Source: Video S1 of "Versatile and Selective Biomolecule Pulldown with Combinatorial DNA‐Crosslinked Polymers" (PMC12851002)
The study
The authors work with very long acrylamide-based polymer chains carrying short DNA anchor strands. Added DNA strands hybridise to the anchors: catcher strands bind a chosen target, and crosslinker strands can pair with one another. The crosslinkers come as mixtures of differing diversity.

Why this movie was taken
To follow the polymer over time in the presence of one mixture, CCL-64 (three mixed-base positions, 64 unique crosslinker pairs), while the sample is cooled from 47 to 37 °C. There are no cells or organisms in the sample. It is a single panel of fluorescence microscopy, probably confocal. Green is probably a nucleic acid stain marking the DNA on the polymer (SYBR Gold is used for the paper's still images; the dye and the polymer variant, probably P20, are not stated for this movie). The printed clock runs from 0:00:00 to 0:17:17, read as h:mm:ss, so about 2 s per frame if evenly spaced. Scale bar 7 µm.

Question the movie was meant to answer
Does the distribution of the polymer in solution change during cooling with these crosslinkers, and if so how and when?

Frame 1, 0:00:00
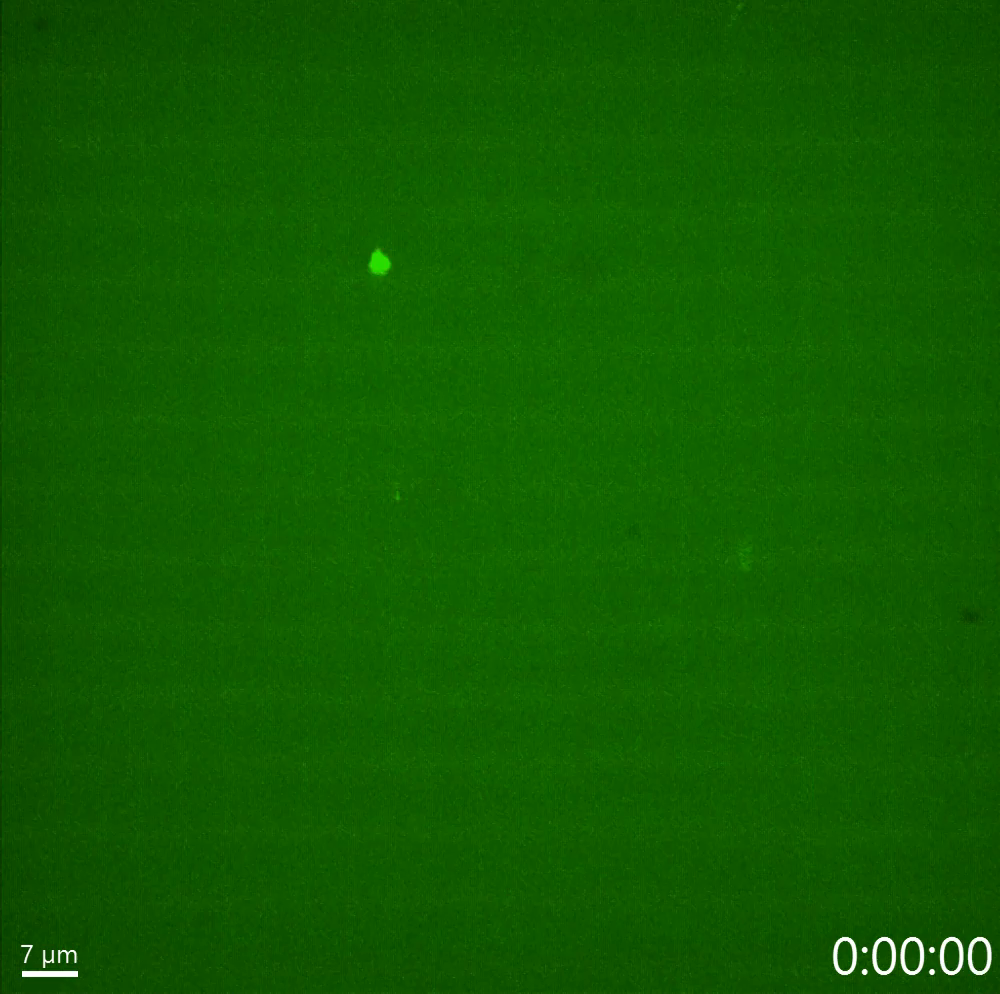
The polymer is still dissolved and spread through the solution, which is what weak crosslinking near 47 °C would give. Each very long acrylamide-based chain carries many short DNA anchors; crosslinker strands hybridise to these and expose ends that can pair with complementary ends on the same chain or on another. Each such pair is probably short-lived when warm, but cooling slows its dissociation, and with many pairs per chain even a small drop in temperature could switch the chains from free to bound together. In CCL-64, three mixed-base positions divide the crosslinkers among 64 matching pairs. In a related gel of DNA-anchored chains, strands were predicted to pair almost only with their own match; greater diversity favoured links between chains over links within one chain, and lowered the melting point because each pair was more dilute (PMC10716043). The experiment asks whether cooling to 37 °C makes the polymer gather into a separate phase or gel.

For now the signal, probably stained DNA, is almost even across the field, so any chain clusters are too small or too sparse to resolve. One compact, DNA-rich-looking particle about 2.5 µm across stands out, with a few faint specks. It could be an early aggregate, undissolved polymer or dye-binding debris; one frame cannot tell.

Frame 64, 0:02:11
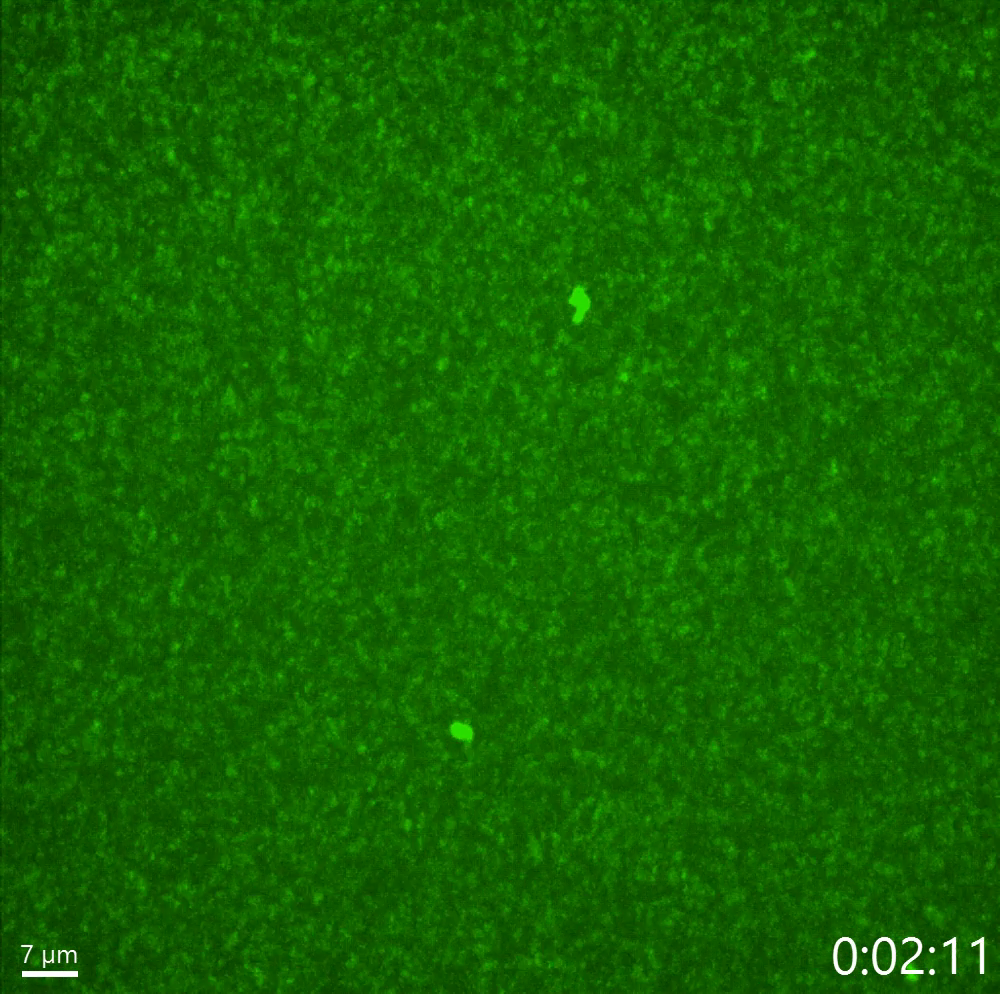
The polymer has begun to leave its evenly dissolved state: chains are gathering into countless small DNA-rich clusters throughout the solution. The stain is smooth for the first half minute, begins to turn grainy at about 0:00:35, is plainly grainy by 0:01:07, and by 0:02:11 has patches roughly 1.5 µm across with dimmer solution between them. Contrast keeps building through the interval, so chains join progressively rather than in one abrupt switch. Probably cooling has made crosslinker pairs last long enough that each chain holds several neighbours at once. More duplex could also brighten the stain, and the overall signal does rise by nearly a tenth after clustering starts, but that alone would not separate it into rich and poor patches.

Because graininess appears across the whole field within about 10 s rather than spreading from the few bright particles, the chains seem to be demixing spontaneously or nucleating at many sites. Those particles were present before the change and stream through in one direction, at about 7 µm/s at first and near 1 µm/s by 0:02:11, so they are probably pre-existing aggregates or debris carried by flow. Small specks stay sharp even in the early, fast flow, so motion is unlikely to be hiding earlier clusters. The gaps retain signal, so part of the polymer may still be dissolved, though out-of-focus clusters could contribute.

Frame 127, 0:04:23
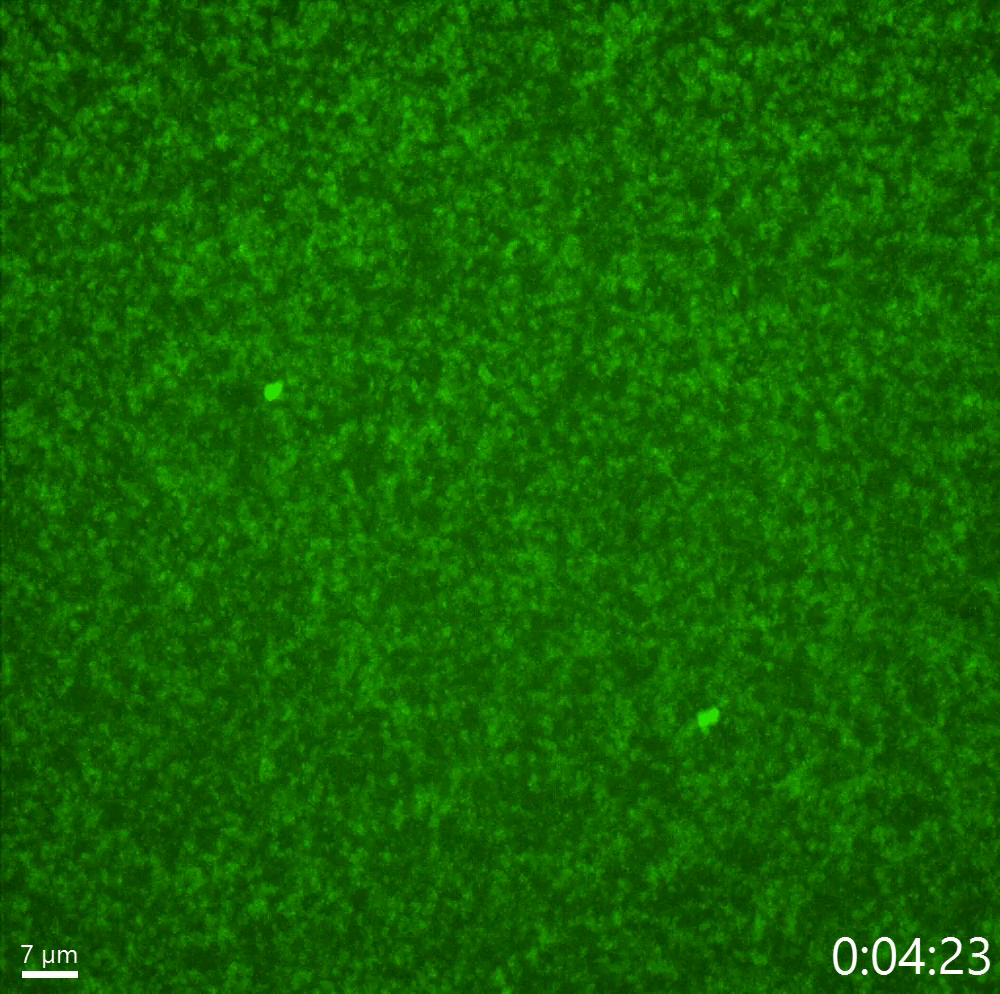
The polymer goes on separating, but more slowly: over these two minutes the clusters join into larger, irregular patches, typically about 1.8 µm wide, and the gaps between them grow wider and dimmer. The gaps lose almost a tenth of their signal while the overall stain stays level, so polymer is moving from the solution into clusters rather than bleaching. The chains had already committed to gathering, so this is probably coarsening together with further uptake, in which drifting clusters meet and unpaired crosslinker ends on their surfaces link them. The patches look ragged and loosely connected rather than round, as if links relax too slowly for them to flow into droplets, though overlapping out-of-focus clusters could give the same look.

The bright particles and the clusters around them travel together in roughly the same direction, at about 0.4-0.6 µm/s. That suggests bulk flow carrying everything, unless the stage is drifting, so the particles' passage does not itself show whether a gel has formed. The clusters have probably not locked together, because even when followed along the flow their fine pattern is lost within about 8 s, by rearranging or leaving the focal plane. No depleted zone forms around the particles and they do not visibly grow, which again argues against them seeding the change.

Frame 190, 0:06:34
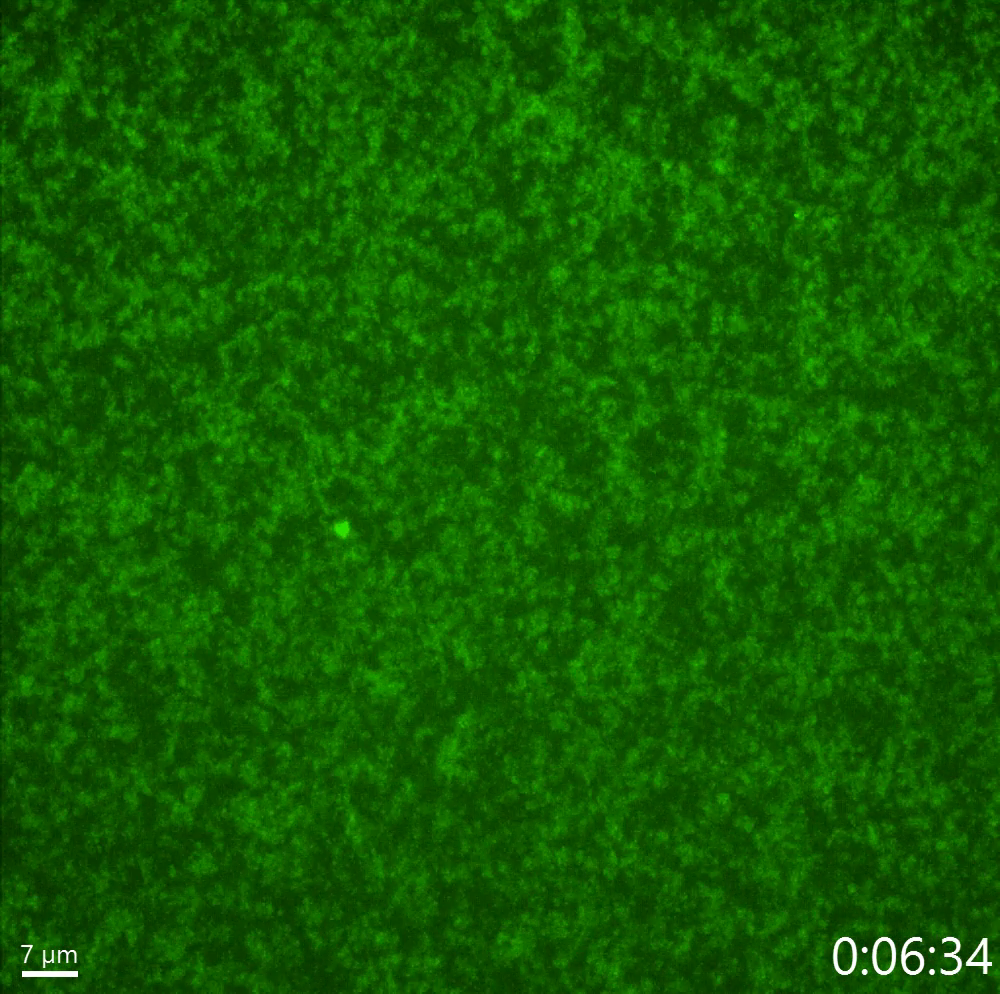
The polymer continues to coarsen: DNA-rich clusters join into branched, chain-like assemblies several micrometres long, and the gaps between them widen and darken, many reaching 2-4 µm. The change is gradual, with no second sudden step, and the contrast between rich and poor regions is levelling off, so the chains are probably reorganising material that has already demixed, with clusters meeting and linking through free crosslinker ends. Little polymer may now be left in solution, but the overall stain has also fallen by about 7%, so bleaching could explain much of the gaps' darkening. The assemblies still do not round up, which supports links that hold too long for the material to flow like a liquid.

The assemblies travel together with the bright particles as the drift speeds up from about 0.6 to 1 µm/s. Particles visible together, and the polymer in different parts of the field, move at somewhat different speeds, so stage drift alone is unlikely. Flow fits better than settling of the particles, since none outruns the polymer around it. The assemblies are probably not one rigid network, because their fine pattern, followed along the drift, mostly changes within about 8-15 s, although some of that could be material leaving focus. Clusters carried in sheared flow would collide more often, perhaps helping the polymer gather.

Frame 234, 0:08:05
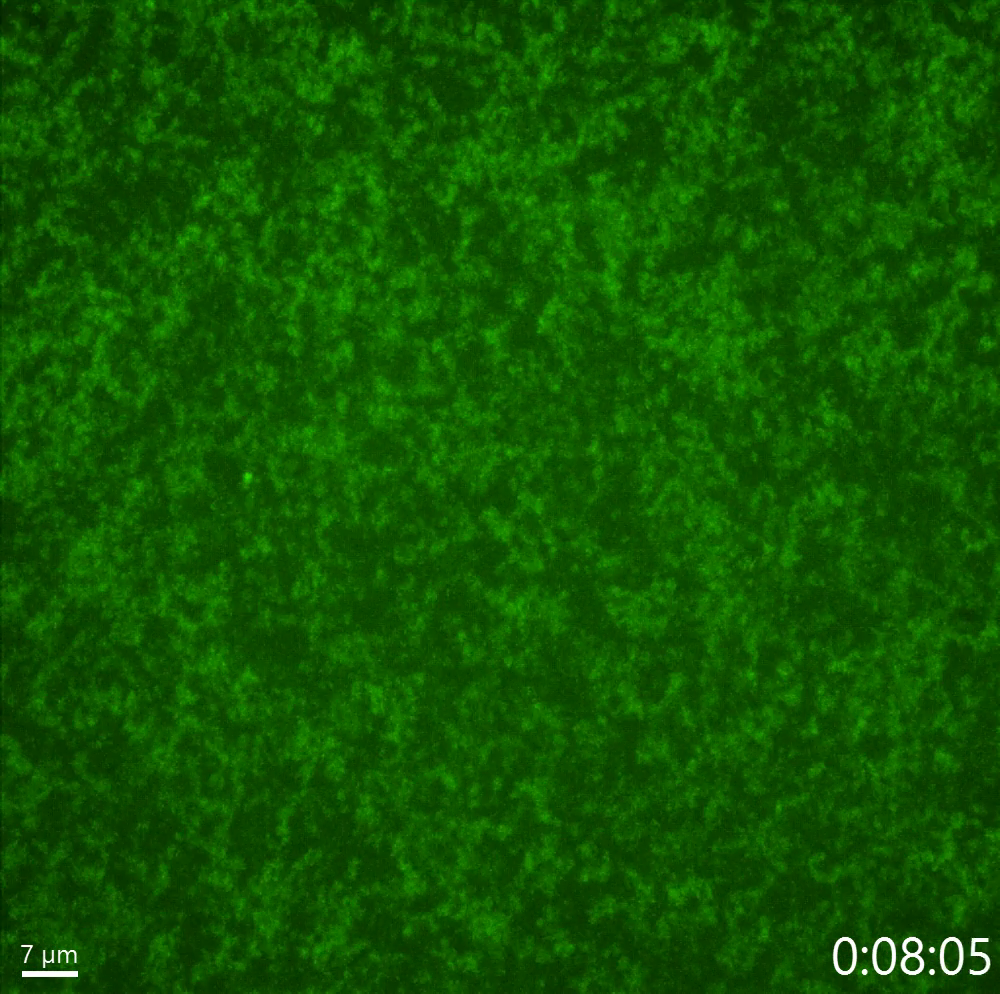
The polymer keeps coarsening without a new transition: ragged DNA-rich assemblies merge into looser, broader branched patches, and some of the depleted gaps now reach about 4-6 µm. The contrast between rich and poor regions stops rising near 0:07:00 and then slips slightly, so uptake of dissolved chains has probably finished. Growth now likely depends on whole assemblies meeting and linking, which is slower than the first clustering. They still look open and irregular, so crosslinks probably hold too long for the material to round up, although cooling may still be strengthening them.

The assemblies are carried bodily through the field at about 1 µm/s, in nearly the same direction and at about the same speed as the bright particles. One particle crosses nearly 60 µm at a steady 0.7-0.8 µm/s, but the polymer moves along with it, so its path tests no obstruction. The drift of polymer and particles gradually bends sideways together, which fits bulk flow rather than settling. The assemblies are probably not one rigid network, since their fine detail, followed along the flow, is mostly replaced within 8-15 s, by rearrangement or by leaving focus. Flow could bring assemblies together but perhaps also shear weak links.

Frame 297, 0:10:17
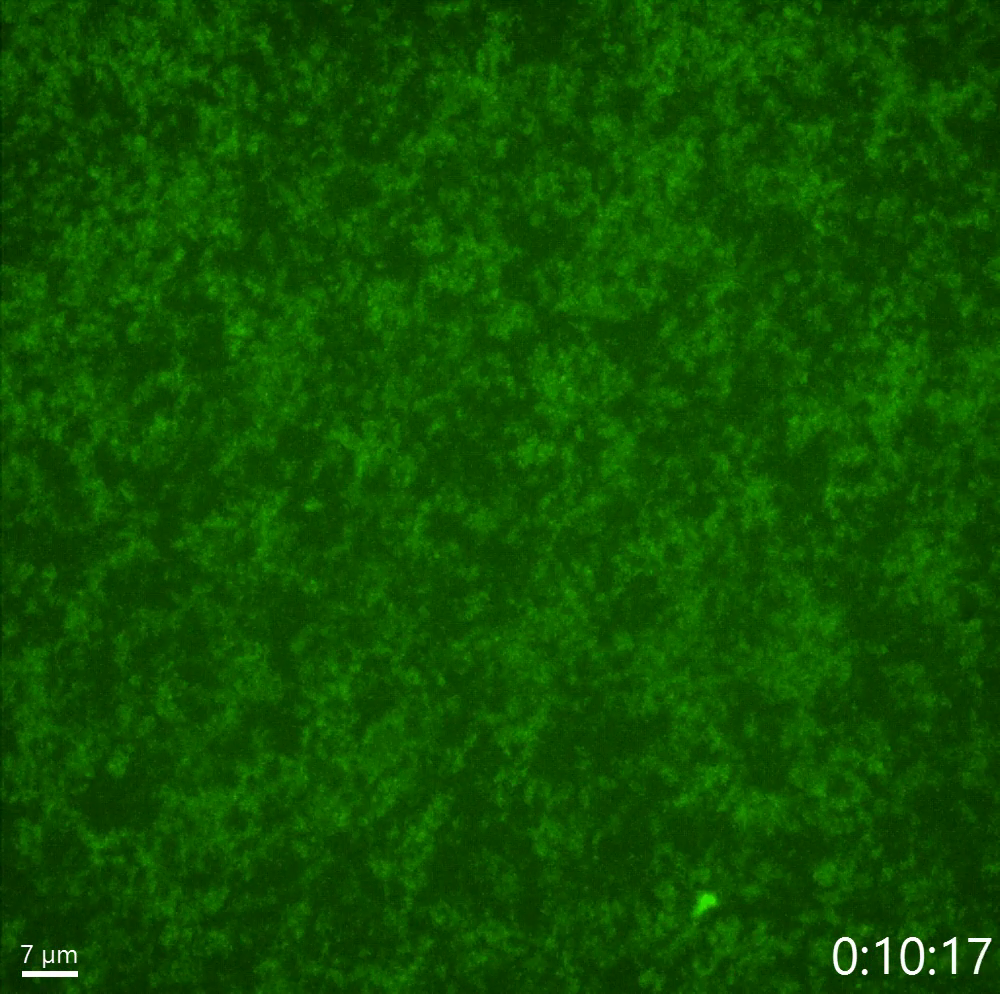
The polymer keeps coarsening steadily over these two minutes: the ragged, branched DNA-rich assemblies grow from about 2.2 to 2.5 µm in typical width and the depleted gaps widen by more than a tenth, many now 4-6 µm or more. Large assemblies are probably still meeting and linking, while multiple crosslinker pairs hold them too firmly to round up. Contrast within the fine pattern goes on falling, so the assemblies are not visibly compacting; looser packing, bleaching or more overlap in depth could each explain that.

Polymer and particles still drift together, at about 1.1 µm/s and along an increasingly slanted path. Several brighter, irregular particles, some 3-4 µm long, pass through at roughly 0.6-1.4 µm/s. Two visible together differ nearly twofold in speed, and the polymer around the slower one is slower too, which fits sheared flow rather than stage drift or particles settling through the polymer. Such shear argues against one rigid network, and the fine pattern still mostly changes within about 15 s even when followed along the flow. The particles may be compact polymer aggregates or debris; the surrounding polymer shows no depletion around them, so they are probably carried in rather than grown here.

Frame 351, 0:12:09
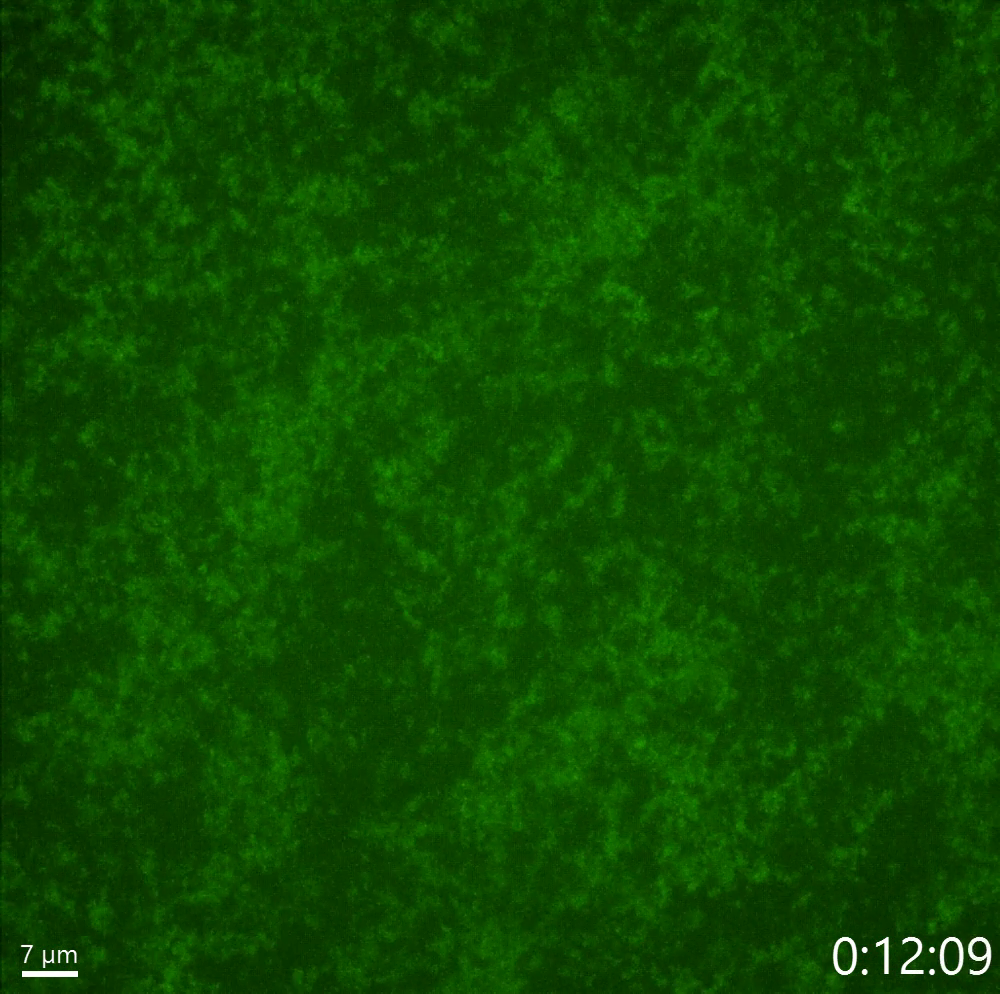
The polymer is now gathering on a larger scale: ragged DNA-rich assemblies group into loose, cloud-like bands tens of micrometres long, and several depleted regions between them reach about 10 µm or more. The grain within the clouds hardly grows any further (about 2.5-2.6 µm), so existing clusters are probably linking into open flocs rather than compacting or fusing. That fits multiple crosslinker pairs holding clusters where they touch and preventing them from rounding up. The stain also dims by about a tenth, through bleaching or polymer leaving the focal plane.

Broad polymer-rich clouds remain recognisable for about a minute as they drift together along the same slant as the particles did. A cloud's drift falls from roughly 0.7 µm/s near 0:11:00 to 0.2 µm/s or less by 0:12:09, and the whole field slows with it, though unevenly. Probably the flow is weakening; growing links could also be resisting it, but these frames cannot show that a sample-wide gel has formed.

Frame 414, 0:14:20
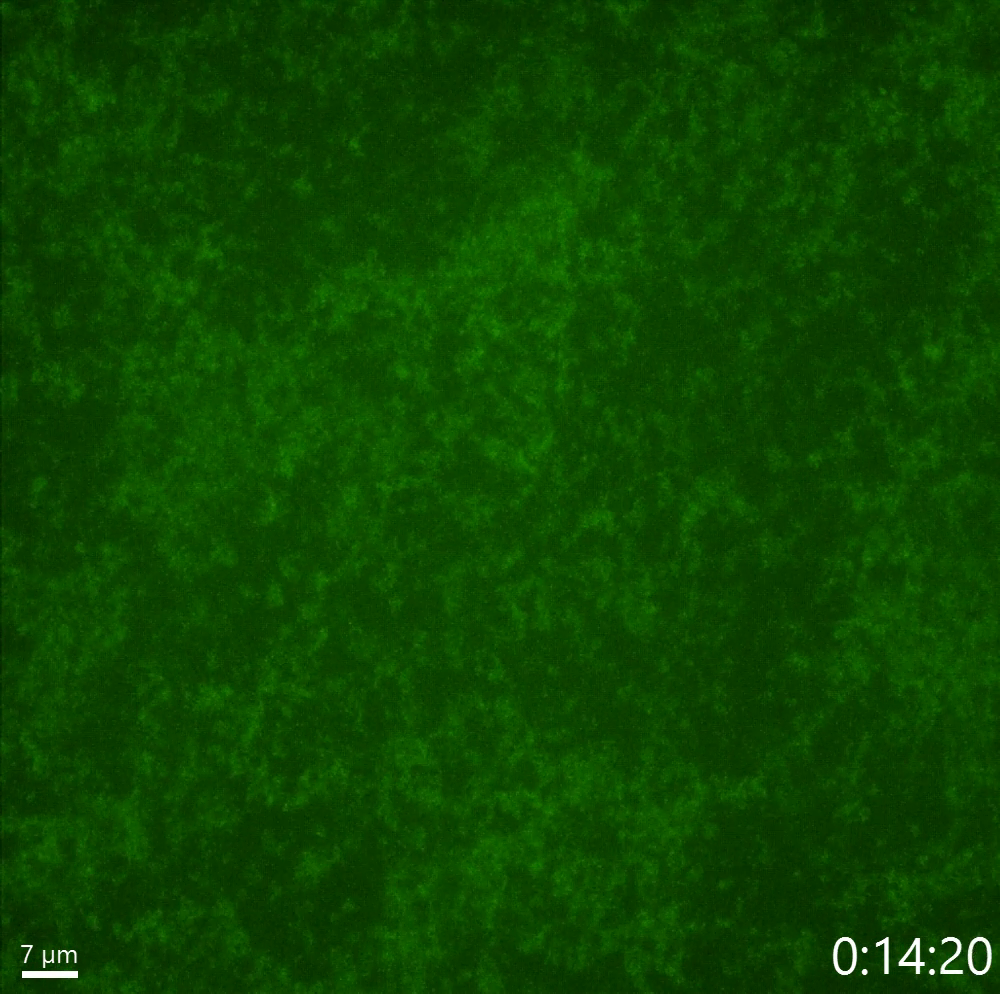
The polymer stays in a loose, cloud-like arrangement that now moves much more slowly. The DNA-rich cloud nearest the centre stays recognisable for the whole two minutes and shifts only about 8 µm, while a lower cloud drifts roughly 11 µm in the first minute and 5 µm in the second. This supports a weakening flow. Because the clouds slow by different amounts, stage drift alone does not explain their motion.

Two neighbouring clouds come to look like one continuous band, perhaps as crosslinkers tie flocs together where they touch, though overlap in depth could look the same. Within the clouds the ragged grain is still about 2.7 µm wide, and much of its detail changes over about 20 s, so small assemblies probably still shift or leave focus. That detail nevertheless survives clearly longer than it did in the faster flow, which fits calmer liquid, firmer links or both. No large particle crosses to test for resistance, so a weak gel remains possible but unproven. The clouds also look dimmer and softer, probably from bleaching or focus rather than polymer redissolving, since cooling should favour pairing.

